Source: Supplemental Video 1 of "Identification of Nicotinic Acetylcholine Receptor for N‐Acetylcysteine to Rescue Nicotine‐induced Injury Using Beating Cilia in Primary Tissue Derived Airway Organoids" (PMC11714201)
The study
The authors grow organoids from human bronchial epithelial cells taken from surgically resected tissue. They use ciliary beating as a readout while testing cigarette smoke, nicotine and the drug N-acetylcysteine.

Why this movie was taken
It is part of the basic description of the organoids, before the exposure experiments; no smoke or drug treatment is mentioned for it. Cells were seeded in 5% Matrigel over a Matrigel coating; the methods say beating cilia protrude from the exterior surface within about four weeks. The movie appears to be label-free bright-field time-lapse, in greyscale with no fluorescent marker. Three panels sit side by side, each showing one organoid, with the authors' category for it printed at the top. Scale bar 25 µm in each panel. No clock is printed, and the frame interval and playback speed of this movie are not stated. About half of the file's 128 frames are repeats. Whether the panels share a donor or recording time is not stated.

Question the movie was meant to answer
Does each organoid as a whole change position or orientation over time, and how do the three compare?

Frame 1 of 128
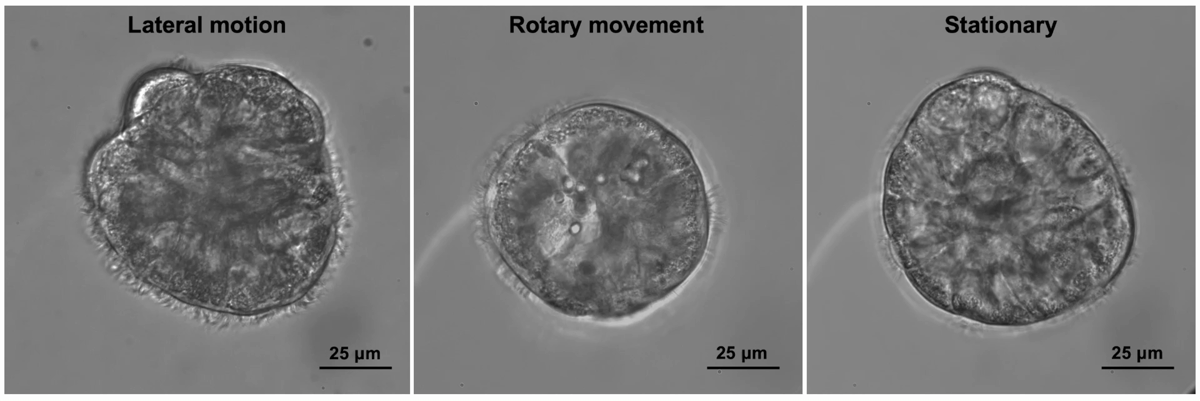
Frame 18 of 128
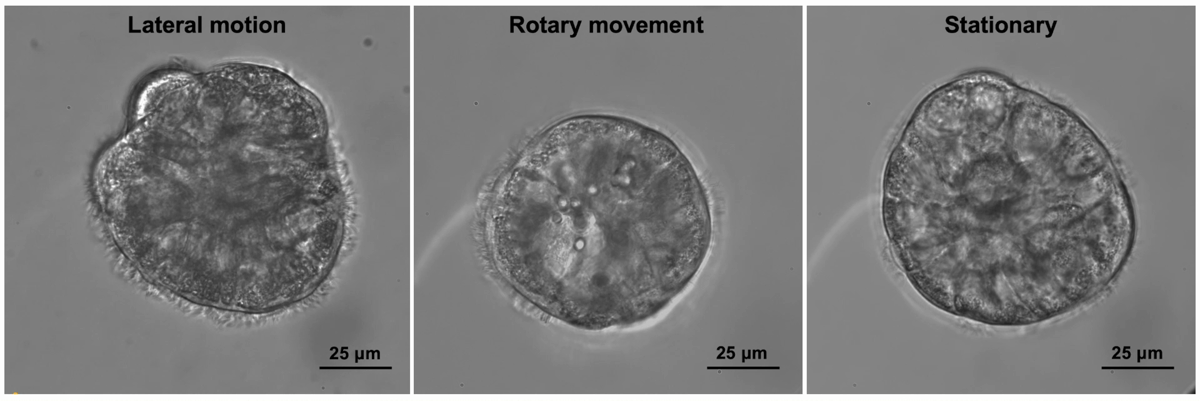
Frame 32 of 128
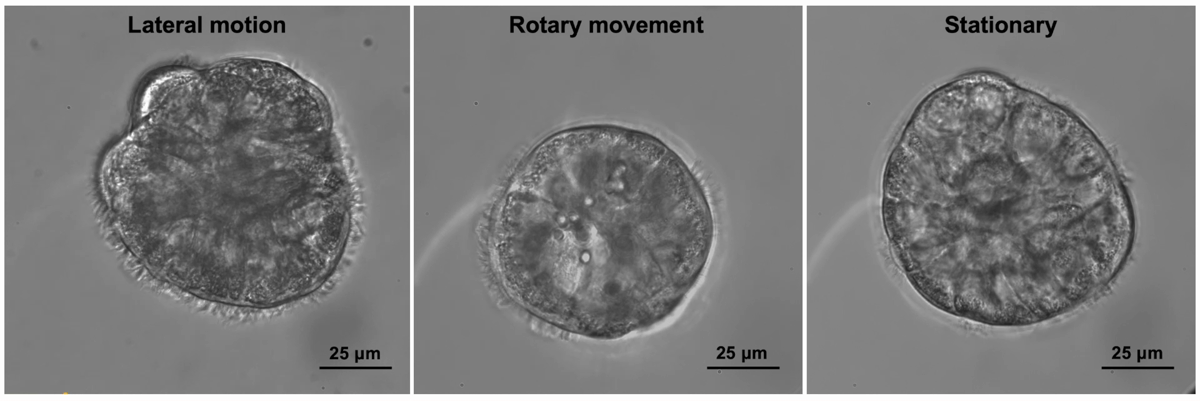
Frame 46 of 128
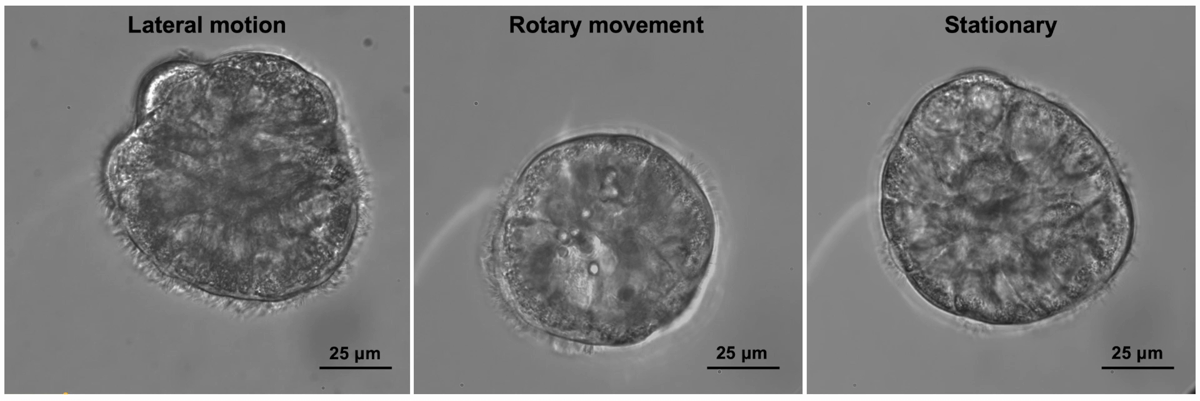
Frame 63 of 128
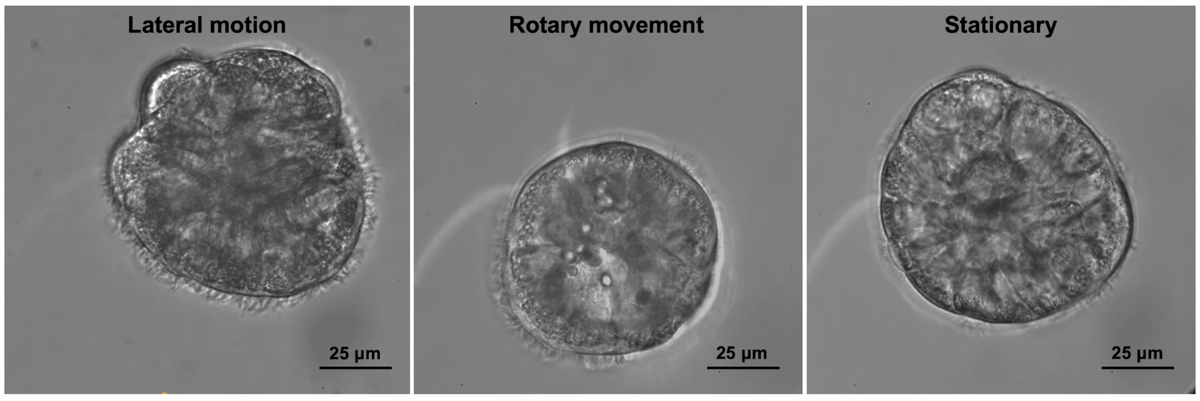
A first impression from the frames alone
The rotary organoid turns about one nearly fixed point inside its own outline, as if pivoting on a contact, so net thrust is not required. Seen: in the fixed close-up, the bright pocket body, the dark body, the single bright spot and the lobed refractile clump can all be placed on arcs around one common point that stays put in the dish. By eye, the bright body stays about 25 µm from that point and the dark body about 26 µm, varying by about 1 µm (bright body) to 1.5 µm, at frames 1, 32, 63, 98 and 127. The notes' own totals (about 29 µm of path for 96-98°) give an arc of about 17 µm radius, less than half the body's radius, so the centre of turning lies within the tissue. Known mechanics: a rigid body turned around a fixed contact has a heading that rotates exactly with the body and keeps the same margin in front. Inference: this pattern was read as body-fixed thrust plus torque, and Note 7 argued against a single Matrigel contact. A single off-centre pivot predicts the same arc from turning forces alone. A free circle swimmer with constant thrust and torque fits equally well, so the category may report where the organoid is tethered as much as how its cilia are arranged.

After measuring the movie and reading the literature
Airway organoid turns about an off-centre point
One cilia-covered human airway organoid turns through 97 degrees about a nearly steady point inside its own outline, more steadily than four sister organoid recordings measured the same way, but this movie cannot show whether it is held there or simply swims in a tight circle.

The test that would decide this, looking beneath the organoid or lifting it off the gel, cannot be run on this movie. What follows is motion, seen; what causes it is untested.

In the single rotary organoid available, 47 non-repeated images show the body turning 97° counter-clockwise while its centre travels 29 µm along an arc of 17 µm radius, about half the body's radius. The path fits turning about one dish-fixed point to 0.2 µm rms. Background specks do not move, and interior and rim agree, so this is in-plane turning and not drift. The first reader's measurement by eye was right.

The point is nearly, not strictly, fixed. It drifts about 3 µm over the movie and scatters 2 to 4 µm between successive images, far above measurement noise. That meets the reader's stated refutation at the shortest scale. As tissue displacement it is small, 0.1 to 0.6 µm, less than the drift of the organoid labelled stationary, so a soft contact would still fit.

Sister recordings help but do not settle it. Other videos were stabilised on the organoid, and their rotating borders return the lost motion; a stabilised copy of the rotary panel gave back nearly the true answer. Of 8 panels in four videos, 3 turn about a point inside the outline and 5 at or nominally beyond the edge. Only 1 of the 8 lies clearly outside once a 10% error in radius is allowed. In matched 4° windows the rotary organoid's centre is steadier than in all 4 sisters that could be compared, by 2.3 to 5 times. This counts against my earlier view that such steadiness is ordinary, and for a contact. Part of the difference may be that a more distant centre scatters more: relative to offset, the rotary value is 0.13 and the sisters' 0.16 to 0.30.

I put an unheld circle mover at about 52% and a soft off-centre gel contact at about 38%. The claim that net thrust is not required is neither shown nor excluded. The pale streak is not a tether; it also appears in the stationary panel.

The paper names the motion types but gives no tracks in its text, Figure 1 or supplement captions. Circling airway spheroids with measured curvature are published (PMC12467051; PMC10811512). What is left is the measured turning centre in one organoid.

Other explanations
1. One soft, off-centre contact with the gel (first reader's reading), about 38%. For: highest steadiness of the 5 recordings in matched windows; pivot tissue strays only 0.1 to 0.6 µm, less than the centre of the organoid labelled stationary (1.0 µm at lag 24); sideways wobble 0.10 µm against 0.19 in the lateral and 0.06 in the stationary organoid; 40% Matrigel coating. Against: no contact visible, drift of about 3 µm, pivot excursion without plateau, step scatter of several µm (the reader's own refutation criterion is met at that scale). On a flat floor the underside of a 36.6 µm sphere would be about 4 µm up at 17 µm offset (inference); cilia or gel could bridge it, so not decisive.
2. Rolling on gel or background flow, about 9%: all three main panels turn counter-clockwise, which would fit flow, but other panels turn both ways; interior and rim agreement indicates in-plane turning.
3. Tether by the pale streak, under 1%: same streak in the stationary panel, correlation 0.98, and in other movies, so optical.
4. Stage drift, under 1%: specks fixed.

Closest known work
Nearest: PMC12467051 (AggreBots; passages opened). Same: human airway spheroids moved by outer cilia, body turning and travel measured together as path curvature, including highly circular motion, with radii over three orders of magnitude. Left as new: locating a dish-fixed centre of turning inside one organoid and measuring how steady it is; this is a small addition.
PMC10811512 (Anthrobots; passages opened): circular, linear, curvilinear and eclectic movers; circular most persistent (92.1%); very high turners skid in place. Freed from matrix; no pivot analysis in passages read.
PMC12376695 (passages opened): straightness and gyration indices only.
PMC10762242 (passages opened): cites a rotating apical-out organoid paper (Wijesekara 2022, iScience), not found or opened, so prior coverage of tethering there is unknown.
PMC8187229 (abstract only): simulated multi-ciliated spheres on helical paths. PMC4354980 (abstract only): asymmetric sperm circle, and transient attachments alter swimming; different cell.

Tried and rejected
My first draft claimed that sister organoids turn just as steadily about points at or beyond their edge. A matched-window test went against it: 0 of 4 are as steady, and only 1 of 8 lies clearly outside under a 10% radius error. Claim withdrawn. Turning pace as a test of pinning: scatter of 0.59° is dominated by repeated or displaced frames. Step scatter as noise: rejected by split-half noise of 0.002 µm. Streak as tether: rejected. Checks gave no output. S5 and the S11 5 mM panel were not measured.

